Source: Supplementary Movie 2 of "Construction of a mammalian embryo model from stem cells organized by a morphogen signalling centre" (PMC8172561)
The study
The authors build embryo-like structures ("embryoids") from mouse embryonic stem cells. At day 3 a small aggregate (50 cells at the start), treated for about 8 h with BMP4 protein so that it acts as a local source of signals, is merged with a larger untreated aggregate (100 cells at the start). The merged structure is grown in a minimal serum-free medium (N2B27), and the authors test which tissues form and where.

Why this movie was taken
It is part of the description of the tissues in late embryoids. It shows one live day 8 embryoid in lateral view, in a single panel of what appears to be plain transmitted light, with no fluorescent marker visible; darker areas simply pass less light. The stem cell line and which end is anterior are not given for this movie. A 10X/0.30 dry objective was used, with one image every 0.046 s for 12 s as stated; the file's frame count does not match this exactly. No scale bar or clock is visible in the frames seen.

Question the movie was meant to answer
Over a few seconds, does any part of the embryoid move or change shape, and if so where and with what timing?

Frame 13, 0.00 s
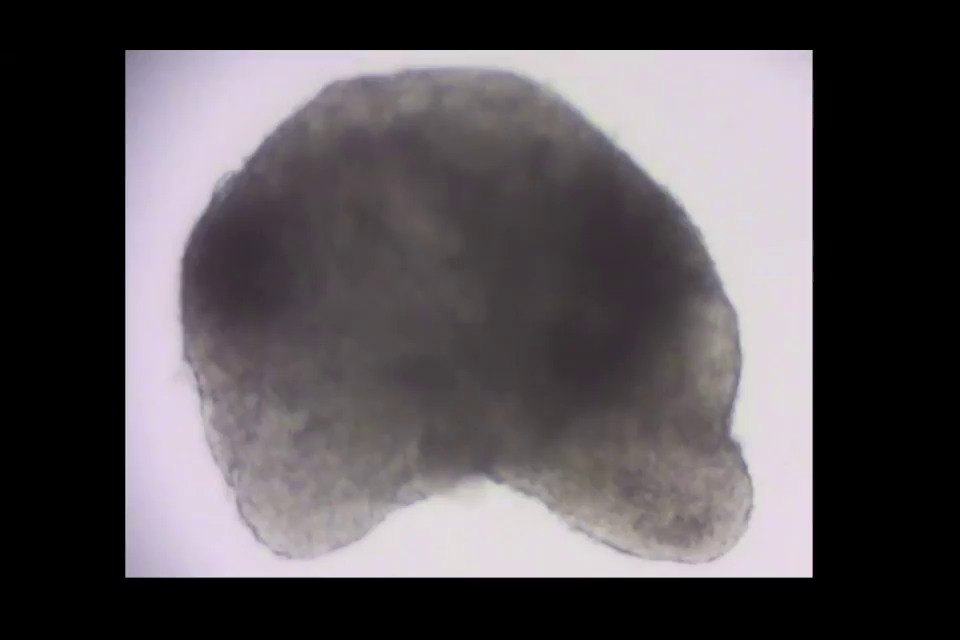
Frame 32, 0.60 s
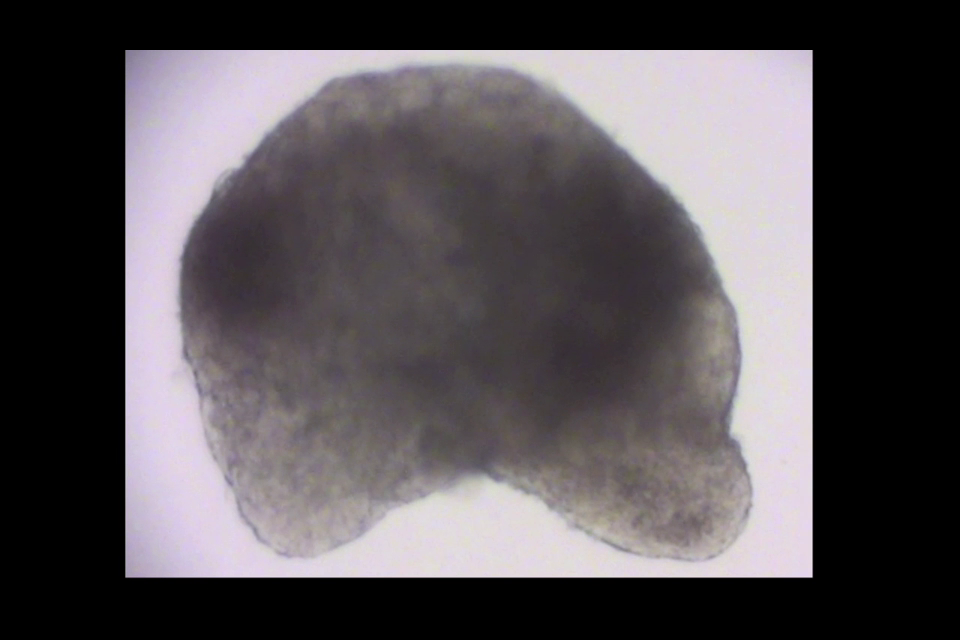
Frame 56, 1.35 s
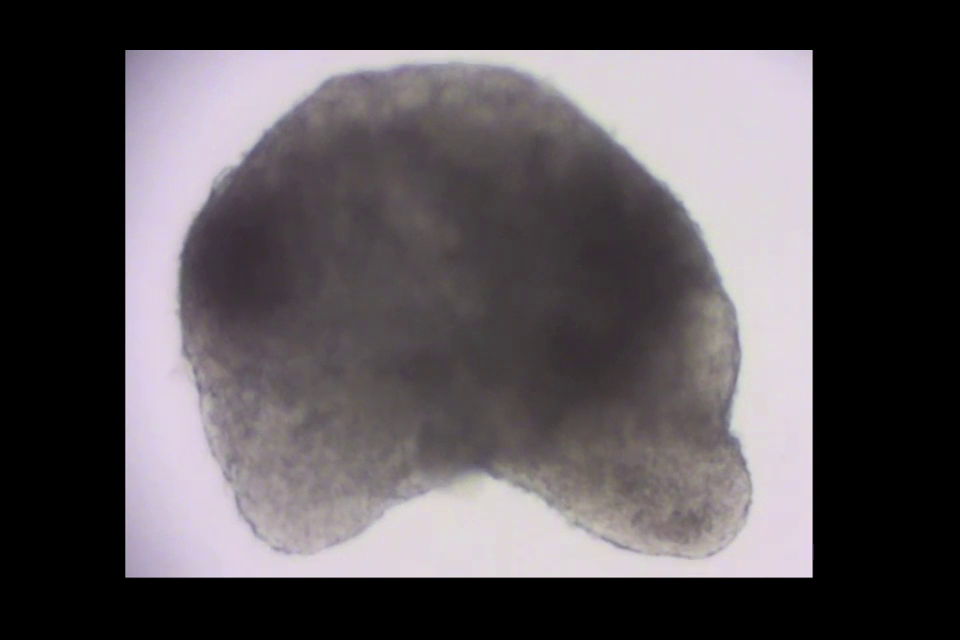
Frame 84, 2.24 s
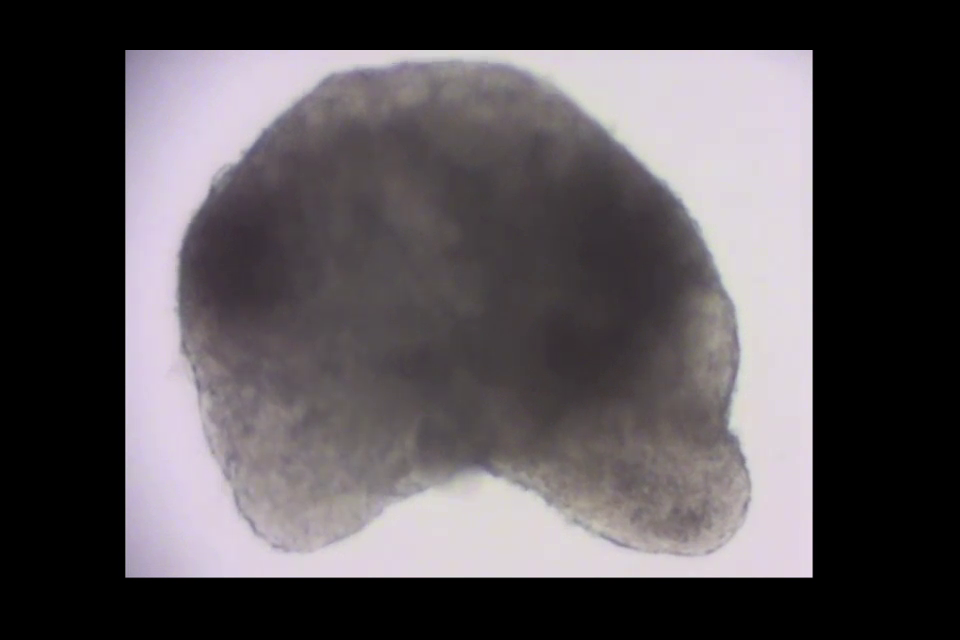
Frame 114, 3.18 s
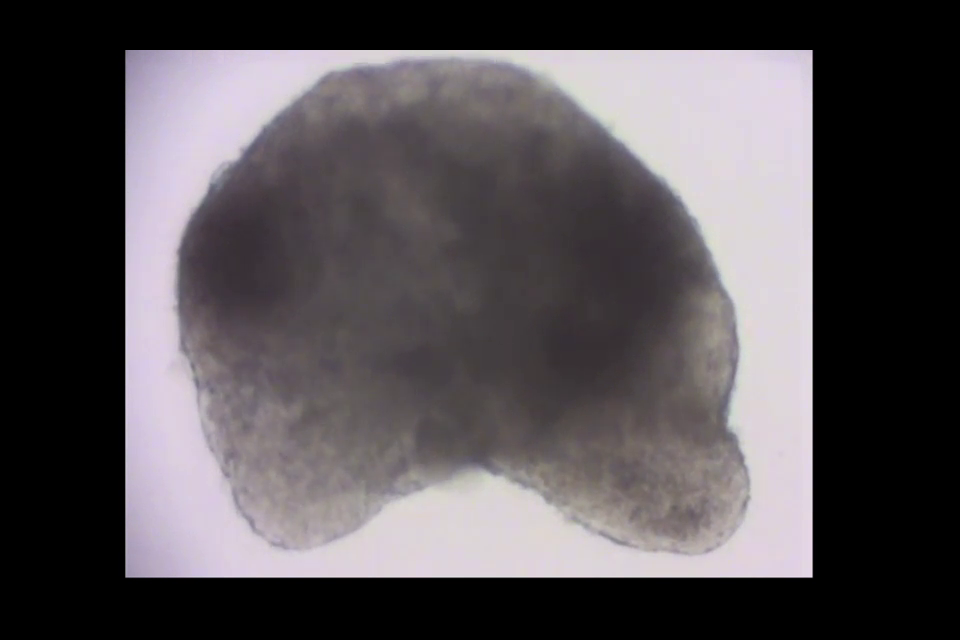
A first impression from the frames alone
One region beats about once per second, twelve times without a missed or extra beat. Seen and measured in the notes: twelve inward pulls of nearly constant size, about 1% of body length. They peak from about 0.75 s to 11.84 s, each lasts about a quarter of a second at half height, and each is followed by about half a second of rest. The same tissue follows the same path each time and recoils. Established knowledge: coupled cardiomyocytes give fast, regular, local pulses like these. Inference: a cardiac-like tissue with a working pacemaker formed here, although only BMP4 was supplied as a local signal and the medium was minimal. No marker identifies the cells, and the absolute rate depends on a time base that does not match the stated frame interval.

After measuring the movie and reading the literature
Beating heart-like tissue in a stem-cell embryo model
One mouse embryo model grown from stem cells pulls inward twelve times in 12 seconds with very even spacing, which fits the beating heart-like tissue that the authors already reported with this same movie.

The first reader saw one part of this day 8 embryoid beat about once per second. The beat is real, and the authors report it themselves. The cell type could not be tested here: there is no marker, calcium signal or drug block for this embryoid.

After removing a slow drift, I measured local tissue displacement. There are twelve inward pulls in the one embryoid filmed. Measured at half-rise they are 1.009 s apart, with a standard deviation of 0.019 s, and last about 0.25 s at half height. Taking the noisier peaks instead, the spread is 0.061 s. A second method that uses raw pixel values and no tracking finds 11 peaks at the same times and misses only the one cut off near the end of the film; two empty background patches give irregular peaks. No frames repeat exactly. Camera shake, compression flicker and looped footage are therefore very unlikely.

Three details need correction. The strongest movement is in the thick left-central body, above the left lobe more than at its base. The rhythm is not confined: 7 of 7 regions move with it, some very weakly. And pull size is only roughly constant, varying by 12-21% between regions' beats, with a clearly smaller second beat in the core. The simplest reading is an internal contracting mass that tugs on the rest (inference). The left lobe lags the core in 12 of 12 beats by about 0.09 s, which could be a travelling contraction. But the barely moving right lobe lags too, in 11 of 12 beats by 0.05 s, so passive delay suffices.

The rate is uncertain. One cycle is 32.1 frames: 1.01 s if the film lasts 12 s, 1.48 s at 0.046 s per frame. Both fall within the 30 to 60 beats per minute of the early mouse cardiac crescent.

Cardiac-like tissue is well supported from other embryoids of the same study. The paper cites this movie for tissue that starts beating at D7.5. It shows Mesp1, Smarcd3 and Myl2 antero-ventrally, and Tnnt2 and Nkx2-5 in the D8 heart cluster. Against taking this for granted, 31% of 70 embryoids lacked Myl2. 'A working pacemaker' is an inference from regular timing. The other movie is a D6 series at 20 min per image and cannot test beating.

Beating is also known in gastruloids and ETiX embryoids. What remains is a regularity measure for one embryoid over twelve seconds: a useful number, not a discovery.

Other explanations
1. Camera, stage or compression artefact (<1%). Against: background has no regular rhythm; regions differ in size and timing of motion. 
2. Looped footage (<1%). Against: no exact repeats, continuous drift. 
3. Smooth or skeletal muscle (about 3%). For: gastruloids can form skeletal muscle (PMC11585638). Against: less regular or slower behaviour expected (established knowledge), and this paper reports heart markers. Not excluded by any test in this embryoid. 
4. Cavity collapse or epithelial pulses (about 1%). Against: these usually take minutes or longer (established knowledge). 
Secondary question, the lobe delay: travelling contraction (about 30%) or passive mechanical delay (about 70%). The left lobe is later than the core in 12 of 12 beats, by 0.085 s at peak and 0.088 s at half-rise; but the right lobe, barely moving, is also later in 11 of 12 at half-rise, by 0.051 s.

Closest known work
Nearest: PMC8172561 (source, opened at passages): same movie, beating reported. Left as new: only the regularity figure for one embryoid. 
PMC5059139 (opened at passages): mouse cardiac crescent, about 30 then about 60 beats per minute; same range, natural embryo, calcium imaging. 
PMC4285868 (opened at passages): beat rates from 10 s brightfield films of the early mouse heart; same type of measurement, natural embryo. 
PMC11585638 (opened at passages): mouse gastruloids with beating areas by day 7 in about 87%; differs by added bFGF, VEGF and ascorbic acid. 
PMC9534772 (opened at passages): ETiX mouse embryoids with a beating heart-like structure at day 8; differs by added extraembryonic stem cells. 
PMC7867643 (not readable; number recalled from memory, so only a lead).

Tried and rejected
A free per-frame shift could absorb part of the beat; replaced by a smooth drift fit. Flow at the outline and in background is unreliable and was masked. The site-by-site peak-time map had split-half r of only 0.40, so only regional lags are used. A dip before the lobe's pull (mean -15% left lobe, -23% inner part, -19% right lobe) was not claimed, because it also occurs in the weakly moving right lobe. The frame-resampling test gave no clear signature, so the time base stays open. A separate second beating region was looked for: the right lobe follows weakly. One right-body region was too noisy to time (SD 0.086 s). One search for beat regularity in such models found no match, which is weak evidence of absence.

